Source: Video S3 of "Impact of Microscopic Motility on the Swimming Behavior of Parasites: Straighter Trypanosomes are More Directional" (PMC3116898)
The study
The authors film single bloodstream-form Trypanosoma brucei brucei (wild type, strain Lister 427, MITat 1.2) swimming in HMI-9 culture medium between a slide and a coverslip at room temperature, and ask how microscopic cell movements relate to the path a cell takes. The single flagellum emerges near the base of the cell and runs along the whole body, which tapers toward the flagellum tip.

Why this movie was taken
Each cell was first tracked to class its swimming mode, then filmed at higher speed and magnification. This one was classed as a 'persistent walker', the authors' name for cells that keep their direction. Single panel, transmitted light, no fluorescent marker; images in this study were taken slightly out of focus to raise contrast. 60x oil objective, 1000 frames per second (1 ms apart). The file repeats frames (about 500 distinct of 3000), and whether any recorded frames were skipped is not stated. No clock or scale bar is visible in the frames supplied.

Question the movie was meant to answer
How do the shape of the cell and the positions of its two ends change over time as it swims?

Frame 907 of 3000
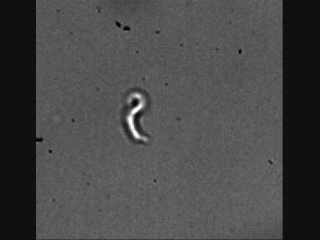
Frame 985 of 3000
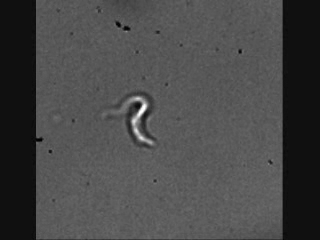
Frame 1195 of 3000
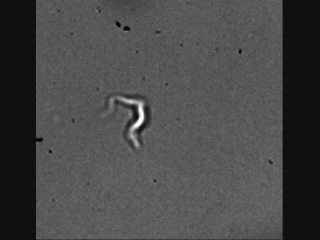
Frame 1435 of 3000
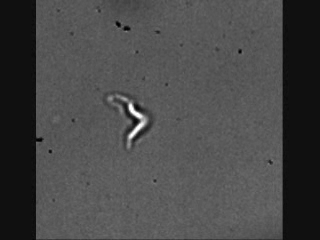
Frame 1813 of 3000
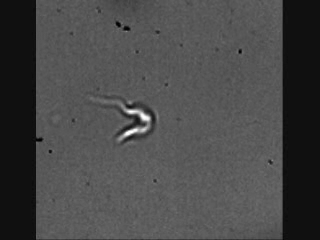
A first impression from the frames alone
A kink recurs at nearly the same distance from the posterior end, as if the flagellum base were a hinge. Seen: a short, fairly straight and often dim stub repeatedly meets the bright body at a sharp angle (685-1113, 1195-1369, 2310, 2567-2995). By eye the stub is always about 10-15% of the visible contour, and it points to one side of the cell around 685-1113 and to the other around 2310-2995. The notes read these as separate bends 'running out' or 'nearing' the end. Known: the flagellum emerges near, not at, the posterior end, so the extreme end has no axoneme. Inference: waves may stop at the flagellum base, with the passive posterior cap turned as a stiff piece, so this bend is a fixed boundary rather than a travelling crest. The cap could act as a small rudder.

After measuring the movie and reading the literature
Tail bend lingers near flagellum base, then slips
In one swimming trypanosome a bend lingers about one-eighth of the cell length from the rear end and appears on alternating sides, but it also slides in from the front and sometimes slips off the end, so it does not behave as a fixed hinge.

A bloodstream trypanosome is driven by a flagellum whose bending waves start at the free tip and run back toward the flagellum base, which lies a little short of the rear end. The first reader noticed a short rear stub meeting the body at a sharp angle, at nearly the same distance each time, and proposed that the flagellum base is a hinge. The deciding tests, a base marker and several cells, cannot be run on these movies.

The kink is real in this one cell. With the midline traced in every kept frame, the rearmost curvature peak has medians of 13.5, 13.0 and 13.5 px in the three stated windows, SD 1.0-1.5 px, about 13-14% of a 93-105 px contour. It survives changes of tip threshold and smoothing. A simulated travelling bend put through the same tracer does not produce it, and a simple tapered free end does not match its concentration.

A strict hinge is not what the curvature map shows. In 5 of 5 episodes the bend slides rearward, and in 2 of 5 it passes 10 px and fades; one can be watched at 1156-1576. Around 450-650 and 1550-1900 it is missing or far forward. A second bend dwells almost as often at 31-35 px. The other high-speed cell, Video S4, lacks the fixed distance: its rear bend ranges over 7.5-20.5 px and bands slant into the end, though tracing is poorer and foreshortening may contribute.

The side switch is not confined to the stub. The mean curvature profile of 8-55 px during 651-1096 is the mirror of that at 2151-2996 (r = -0.96), as a rolled cell would show. But the flip is staggered: 35 px changes sign hundreds of file frames before 13 px, and the whole-movie sign correlation between them is 0.40. So a rigid roll is out; a rolling twisted body or a slow travelling bend remains. Roll itself was not seen. A rate of 2.4 Hz, inferred from sign changes, is near the published 2.7 +/- 0.4 Hz.

Best account, about even odds: bends slow and dwell in a stiff, damped rear. Damping, stiffer posterior and a little-deforming posterior 3 um with the pocket at 3 of 24 um are published. Whether beats stop at the kink is undecided: coherence with it is high early and low late. The rudder idea was not tested.

The source paper uses the skeleton for end-to-end distance and end motion; no curvature map was found. This is a modest, single-cell detail of a known kind.

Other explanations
1. True fixed hinge at the flagellum base with a stiff passive cap. For: location near the expected pocket, straight stub, SD about 1 px in two windows. Against: 5 of 5 episodes drift, 2 of 5 run out, gaps at 450-650 and 1550-1900, S4 slanted bands. About 12%.
2. Elastic free end plus slowing: curvature must vanish at a free end, so bends slow and fade with no special place. For: lower limit near 8-10 px, run-out. Against: a taper alone does not give the 68% pile-up; taper plus slower wave speed was not simulated and could. About 20%.
3. Permanently bent rear rolling rigidly. For: r = -0.96 mirroring. Against: positions drift and the sign flips at 35 px about 270-460 file frames before 13 px. About 7%.
4. Tracing, taper or focus artefact. For: the last 10 px is dim even without a kink, and the last 6-8 px is blind. Against: visible by eye, robust to thresholds, not made by the synthetic wave. About 1% for the kink; the dimness itself is best read as taper or focus, not evidence of a hinge.
Remaining 10%: another cause. Rudder function: not tested.

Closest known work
NEAREST: PMC12136433 (opened, passages). Its model puts the flagellar pocket 3 um from the posterior end of a 24 um cell and uses the posterior 3 um as a reference because it deforms little; measured rotation 2.7 +/- 0.4 Hz. Same: a little-deforming rear of about the same length, rotation. Left as new: a measured curvature pile-up near that point in one cell, with drift and run-out.
PMC3499580 (opened, passages): tip-to-base waves increasingly damped by the body, rotation about the long axis, less flexible posterior in the model. Differs: no kink position found.
PMC4288712 (opened, passages): imposed bending amplitude falls toward the posterior; anterior more flexible.
PMC4752354 (opened, passages): waves run tip to flagellar pocket; shape from beat, chirality and stiffness; some waves fail to reach the posterior during a halt.
PMC5308837 (opened, passages): rotation of procyclic cells scored from posterior reorientation.
PMC6737910 (opened, passages): procyclic tumblers hold the proximal flagellum in a curve on a ~100 ms timescale while the distal part beats; nearest to a held bend, but mid-cell and with a reversed beat.
Listings only: no posterior hinge paper seen.

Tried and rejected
Synthetic full-amplitude travelling bend: slanted bands to 7.5 px, so tracing alone does not make the band. Analytic tapered free end, four lengths: no matching pile-up; taper plus slowing not simulated. Beat-band coherence: inconsistent between windows (0.59-0.71 early, 0.03-0.33 late at 12-16 px), so neither transmission nor blocking of beats is claimed. Simple rigid roll: rejected because 35 px and 13 px flip at different times. Low-threshold full-length tracing jumped onto halos in many frames; only inspected clean frames were used for length. S4 tracking after about 2280 failed forward and often in reverse, so only 1-2270 is reported. Exact duplicate detection failed because of recompression noise; times rest on the stated 500 distinct of 3000.

